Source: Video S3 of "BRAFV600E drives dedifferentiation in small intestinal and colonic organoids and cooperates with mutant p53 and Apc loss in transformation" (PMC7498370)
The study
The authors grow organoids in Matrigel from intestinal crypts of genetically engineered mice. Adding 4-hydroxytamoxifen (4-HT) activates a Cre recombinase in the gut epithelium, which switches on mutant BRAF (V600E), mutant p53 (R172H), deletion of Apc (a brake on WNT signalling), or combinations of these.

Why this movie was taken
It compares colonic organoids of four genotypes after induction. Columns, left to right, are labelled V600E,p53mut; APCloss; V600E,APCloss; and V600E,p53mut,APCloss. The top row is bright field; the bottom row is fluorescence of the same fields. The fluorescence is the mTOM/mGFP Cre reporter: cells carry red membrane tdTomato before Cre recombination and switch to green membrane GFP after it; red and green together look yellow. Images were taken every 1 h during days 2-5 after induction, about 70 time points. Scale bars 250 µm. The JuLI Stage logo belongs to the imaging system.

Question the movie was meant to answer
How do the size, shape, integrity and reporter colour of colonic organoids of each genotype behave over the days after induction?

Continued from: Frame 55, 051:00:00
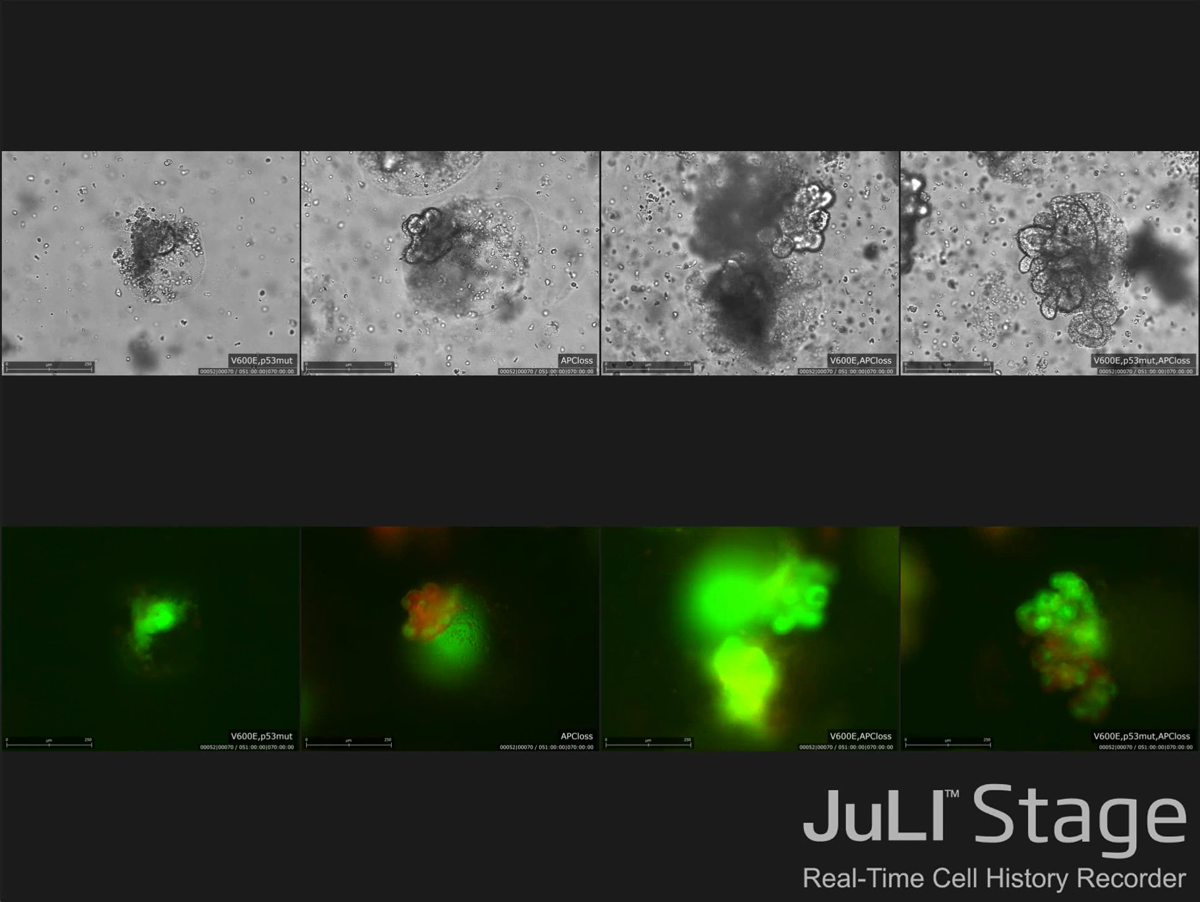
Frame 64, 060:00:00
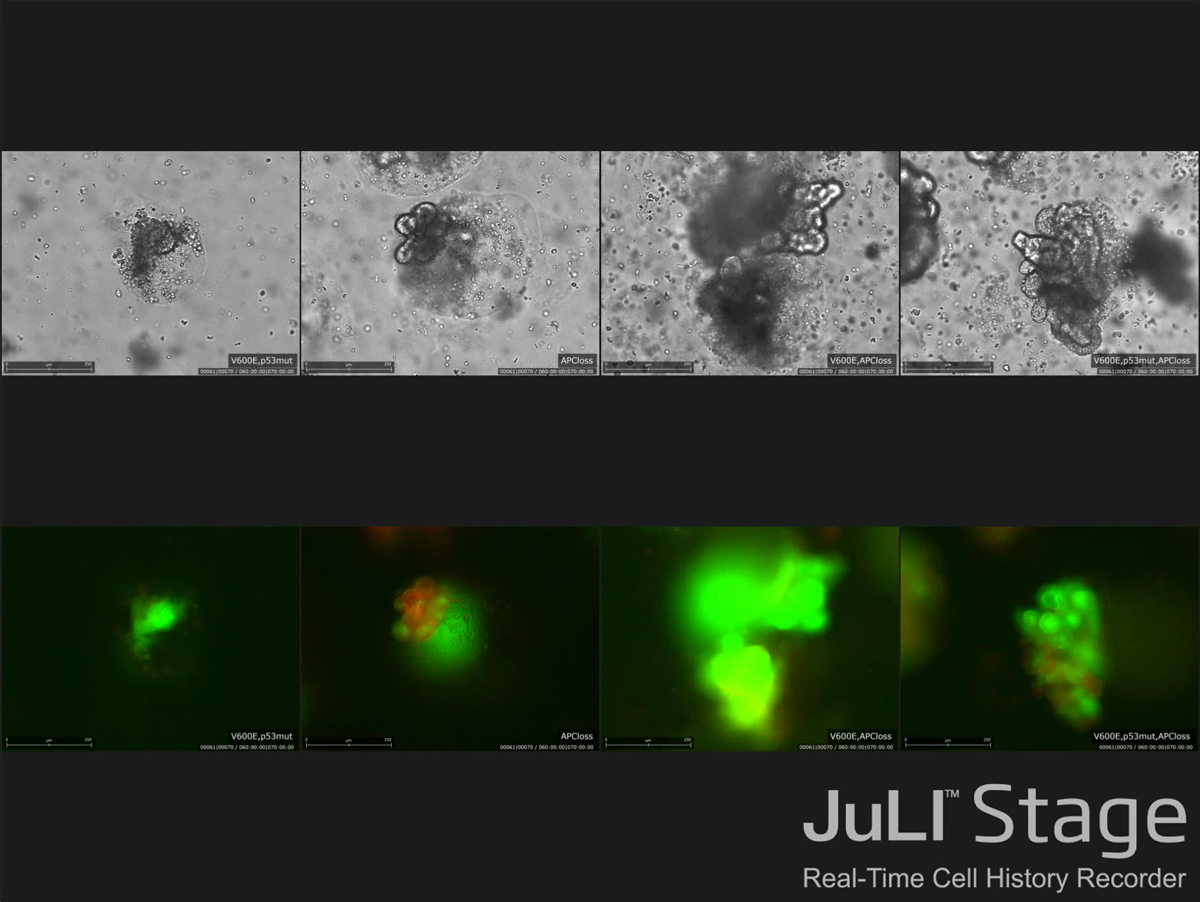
The triple mutant now consolidates its separate units. The lower vesicle, round and distinct at first, elongates midway through the interval and joins the main mass as a thick-walled lobe. The fluorescent mass does not shrink: GFP increases by about a third as the body darkens, which suggests more or deeper-stacked cells rather than fluid loss alone. Sealed epithelia in contact can fuse, though rotation might also make separate units overlap. GFP-lined rings persist above, so many lumens survive. Below, GFP strengthens relative to tdTomato, continuing the earlier shift. A neighbouring mixed-marker organoid grows steadily into the field.

The smaller V600E,APCloss organoid stretches outward mainly through its upper outer bud, which lengthens. Its buds remain separated by notches in the wall; the broad, continuous GFP signal comes from a saturated display and does not show lumens joining. On its dense neighbour, a smooth, GFP-positive bulge becomes clearer at the upper edge, strengthening the case for surviving epithelium there.

The APC-loss organoid's lobes become rounder and more distinct, and the GFP patches along its margin brighten, through accumulation in cells that had already switched or later recombination. V600E,p53mut remains small, GFP-positive and without growth, its vesicle still partly hidden by granular cells.

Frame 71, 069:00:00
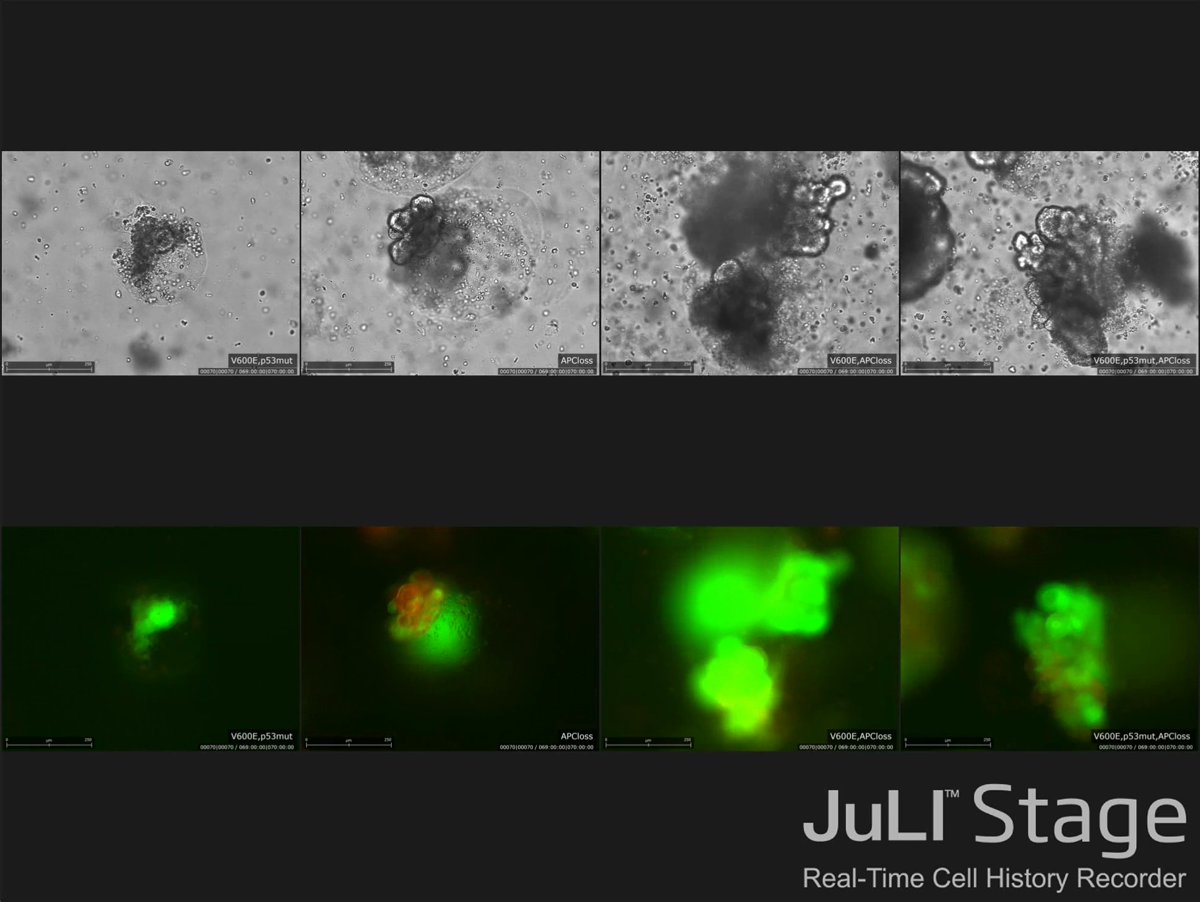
The larger V600E,APCloss organoid, long without a smooth edge, now regains part of its epithelial form. The bulge on its upper edge widens gradually into a walled vesicle, the body becomes broader and rounder, and GFP keeps rising relative to tdTomato. Surviving recombined cells have probably enclosed a lumen, so the earlier deterioration did not destroy the whole epithelium. Its smaller neighbour keeps separate buds: the upper outer one remains long and gains a narrower neck, while the middle one becomes smaller or leaves focus.

The triple mutant rearranges its lobes: rounded domes persist above and to the side, while the lower lobe narrows and darkens. GFP strengthens at the lower tip as tdTomato fades, through reporter turnover or replacement by recombined cells. The neighbouring organoid keeps enlarging.

The APC-loss organoid's lobes become slightly fuller but stay rich in tdTomato, so its behaviour cannot be assigned entirely to recombined cells. V600E,p53mut stays small and GFP-positive, with granular cells still around its blurred wall. In these fields, sustained budding and expansion are clearest in the two combinations of V600E with APC loss, though one field each cannot establish a genotype effect.

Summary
Each organoid is a closed epithelium whose size depends on division, cell shedding and fluid held in its lumens. APC loss should relieve dependence on WNT cues, while V600E drives MAPK signalling. At 0 h recombination is mosaic, and granular, probably shed cells surround several organoids. The larger V600E,APCloss organoid draws in one wall by about 5 h, regains its width but loses its smooth edge by 15 h, then broadens as a dense mass and forms a smooth, GFP-positive bulge between 51 and 69 h. Its neighbour rounds and swells from 6 h to about 27 h, then buds while still spreading, and carries a row of buds by 51 h. The triple mutant turns from a ragged mass into walled units, starting with a lower vesicle by 15 h, expands into thin-walled lobes by 51 h, then becomes denser and rearranges by 69 h. The APC-loss cluster reshapes its buds and grows modestly. V600E,p53mut merges two lumens at about 24-30 h, then loses its sharp wall among granular cells. Division was not resolved, so proliferation remains an inference.

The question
The movie answers partly. V600E,p53mut remains compact and GFP-positive without sustained growth, and its epithelial outline deteriorates after about 38 h. This is not a fixed property of the genotype: in the study's companion movie, another colonic V600E,p53mut organoid roughly doubles its width over 108 h and stays smooth-walled. The focused APC-loss cluster keeps smooth lobes, spreads by roughly 70% in area over 69 h and remains largely tdTomato-positive, with discrete GFP patches from about 15-24 h. V600E,APCloss shows local retraction, loss and partial return of a smooth edge, budding and increasing GFP dominance (6, 15, 33, 51, 69 h). The triple mutant forms many lobes, clearest at 51 h, nearly doubles in length and width, and shifts from GFP-rich and tdTomato-rich regions toward GFP by 69 h. In these fields, expansion and budding are strongest when V600E and APC loss combine; any added effect of mutant p53 is unclear. One field per genotype, mosaicism, focus, GFP saturation in V600E,APCloss and no uninduced control here prevent a firm genotype ranking.

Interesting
1. In the triple mutant, weak GFP patches lie within the tdTomato-rich tissue from early on, and that tissue forms lobes before GFP dominates. Recombined cells may support or later replace their neighbours, but reporter turnover in already mixed tissue explains the change equally well. Confidence in the shift is high, in competition low. Single-cell tracking, a death marker and allele genotyping of sorted cells would separate these.

2. The larger V600E,APCloss organoid forms a smooth, walled bulge many hours after losing its clean edge. A surviving patch may have enclosed a new lumen. Confidence is moderate, since rotation could expose an existing bud or the bulge could lie between the two organoids. Confocal stacks with a junction marker and lumen dye, plus EdU, would test it.

3. Around the APC-loss organoid, faint, roughly concentric outlines enclose granular material and lie farther out by 51 and 69 h; a similar thin outline surrounds the debris of V600E,p53mut throughout. They might mark a widening cavity in Matrigel, or mucus and debris from an earlier lumen. Confidence in the outlines is moderate, in their cause low. Fluorescent Matrigel, mucin and laminin staining, and protease inhibition would distinguish these.

